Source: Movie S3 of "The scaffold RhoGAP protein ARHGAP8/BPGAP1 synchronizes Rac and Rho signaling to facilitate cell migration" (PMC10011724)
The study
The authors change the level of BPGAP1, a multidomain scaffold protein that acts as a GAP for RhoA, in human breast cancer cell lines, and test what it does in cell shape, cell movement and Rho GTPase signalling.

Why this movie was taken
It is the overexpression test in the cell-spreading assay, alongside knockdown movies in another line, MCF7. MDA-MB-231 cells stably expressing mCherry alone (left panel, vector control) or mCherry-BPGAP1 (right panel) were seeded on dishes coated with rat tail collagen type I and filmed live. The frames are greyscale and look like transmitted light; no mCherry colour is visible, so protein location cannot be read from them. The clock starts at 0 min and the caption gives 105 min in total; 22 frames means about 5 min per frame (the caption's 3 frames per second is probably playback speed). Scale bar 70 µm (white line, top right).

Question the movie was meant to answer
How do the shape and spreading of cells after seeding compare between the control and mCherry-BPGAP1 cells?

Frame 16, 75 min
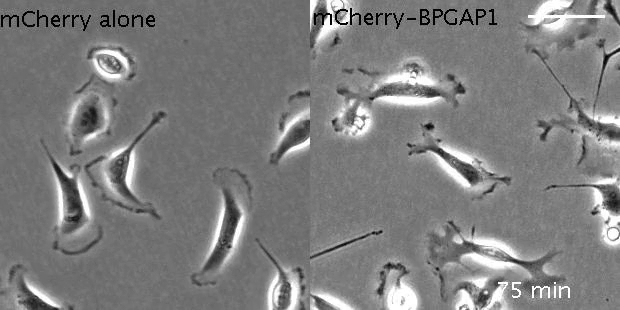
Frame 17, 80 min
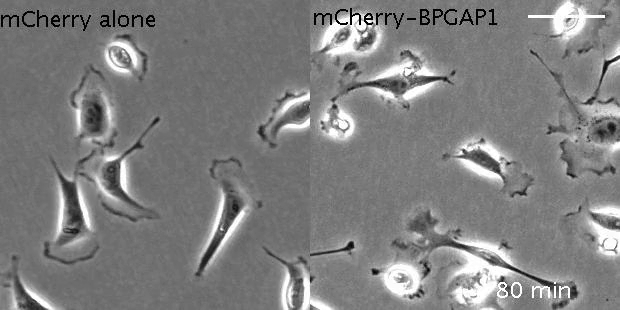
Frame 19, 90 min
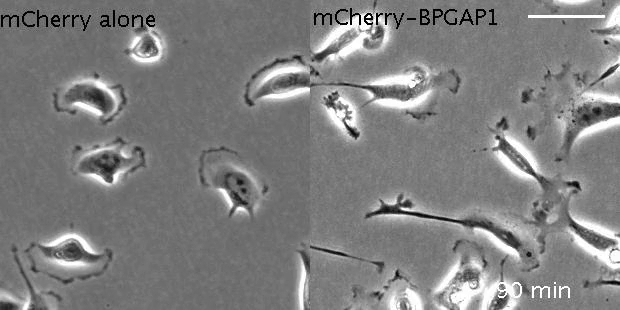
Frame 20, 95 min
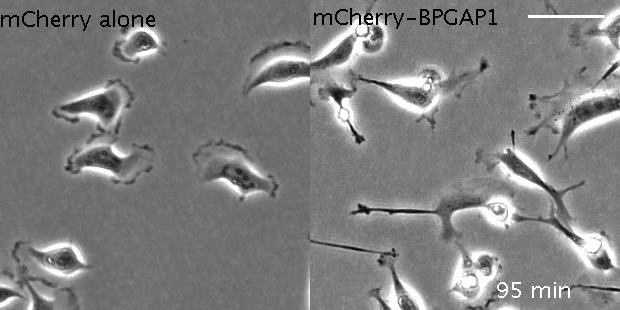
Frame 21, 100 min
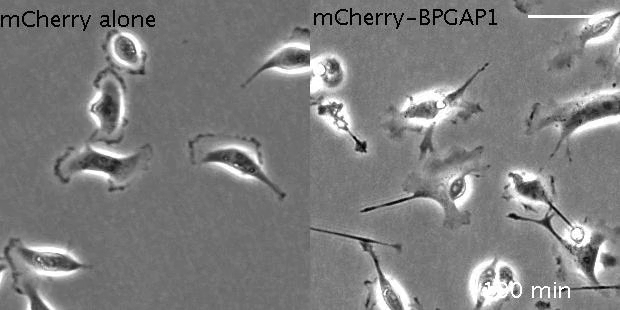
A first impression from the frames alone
Separate control cells release their tails in the same 5 min interval. At 85 min four control cells carry drawn-out tails or side arms: the leftmost fan, the cell with a downward tail, the triangular cell and the lower crescent. At 90 min all four are compact. The lower BPGAP1 spindle also loses one of its two long arms. The earlier notes treat these as individual rear-release events, but control tails otherwise come and go at different times. Simultaneous loss in cells that mostly do not touch suggests a shared trigger, such as a temperature, medium or mechanical disturbance, or a longer real gap between these frames. Less likely is a contractile pulse with a common phase set by seeding. Coincidence among so few cells is also possible. A shared trigger would confound the 90 min comparison of compact controls with armed BPGAP1 cells.

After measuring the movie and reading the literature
Three control cells shorten tails together; cause unknown
Three crawling control breast cancer cells shorten their long tails between the same two pictures and a fourth may, but one neighbour does not, and with so few cells this film cannot tell chance from a shared cause.

What cannot be done comes first: no other field, timestamp or incubator log is available, so the cause of this event cannot be tested directly.

A crawling cell pushes forward, drags a tail and then lets go. The first reader saw several control cells let go between 85 and 90 min and suspected a shared trigger.

Of five control cells that can be scored, three clearly lose a tail or arm: the fan (52 to 17 px), the cell with a downward tail (78 to 33) and the triangular cell (lower arm 63 to 21; a check, measured on). The upper-left cell is borderline: its taper halves by hand, while its outline size does not change. A thin tail at the lower left stays. The lower crescent cannot be scored. So 'all four' is too strong, and the triangle's upper arm and the fan's tail had begun to shorten earlier. In the BPGAP1 panel, judged by eye, one spindle arm goes and several others stay.

The common moment is nevertheless real in the measurements: all five measured arms of the four cells shorten by 33-67%, while mean change in the five earlier intervals lies between -3 and +9%. Automatic outlines confirm the triangle and downward tail but miss the fan.

Is it more than chance? The answer depends on scoring. With three releasing cells, 37% of shuffles give such a cluster; with the borderline cell, 6%; with a further doubtful cell, 0.4%; with the triangle dated one frame earlier, 99%. Hand lengths of the three clear cells give p = 0.04, the smallest value that test can give, for an interval chosen by eye. The shuffle finds planted groups of five or six, but has little power for three. I therefore put chance at about 60%, not higher.

The recording shows no mark of a disturbance. A fixed speck holds still, background is constant, frame difference and cell travel are ordinary. This argues against a longer gap or a jolt, but a brief cooling could leave no optical trace.

The source paper was not found to discuss it. Fig. S3 shows these fields only to 45 min, as does Fig. S7E for similar cells, and the aspect-ratio plot also ends there. A viewer should not compare arm lengths between panels from frame 19 alone.

Single tail release is known: MDA-MB-231 cells retract their rear in a movement cycle of about 45 min. Only common timing would be new, and it rests on three clear cells in one field of one film. Movies S1 and S2 cannot test it. Scoring other fields at 30 s intervals would.

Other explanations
1. Brief temperature, medium or mechanical disturbance (about 15%). For: all 5 measured arms of 4 cells shorten, unlike preceding intervals; one BPGAP1 spindle arm goes too. Against: no stage, background or focus step; no debris burst (control specks 1 at frame 18, 0-3 elsewhere); one control tail and several BPGAP1 arms persist. A disturbance leaving no optical trace is not excluded. 
2. Longer real gap between frames 18 and 19 (about 8%). For: several shapes change, correlation falls to 0.18. Against: mean centroid step and frame difference are ordinary, top and upper-left cells move 11 and 6 px, correlation is lower at 19-20. No timestamps. 
3. Contractile pulse with phase set by seeding (about 7%). For: a contractile phase after isotropic spreading is described. Against: cells are already polarized and migrating; earlier releases are scattered over 50-65 min. 
4. Contact between neighbours (about 5%). For: fan and triangle touch at frame 17, upper-left and triangle nearly touch at 18. Against: the downward-tail cell touches nobody. 
About 5% is left for causes not considered.

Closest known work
Nearest: PMC7380942 (opened in passages): MDA-MB-231 cells retract the rear as part of a movement cycle of about 45 min on average, linked to Rho/Rac waves. Same: cell line and repeated release. Differs: described per cell; the passages read make no claim about timing between cells. 
PMC10881163 (opened in passages): fibroblast trailing-edge retractions are irregular and abrupt; the study itself is on keratinocytes. 
PMC7463699 (opened in passages): spreading Rat2 fibroblasts become crescents or tailed cells, and failed retraction elongates them. No group timing in those passages. 
PMC6863396 (opening only, not opened): membrane tension and rear retraction. 
Searches 22, 29 and 33 found no direct report of simultaneous release. What would be left as new is only the common timing, which is not established.

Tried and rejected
Stage jump, focus or brightness step, longer gap and debris burst: looked for in checks, no sign found; these are indirect tests. Automatic arm length by geodesic distance: wrong at frame 17 (fan 108 px takes in a neighbour) and blind to the fan's loss at 18-19, so hand lengths are primary. My first claim of 85% for chance was withdrawn after sensitivity tests. S1 and S2 as repeats: wrong line, too short, too few cells.

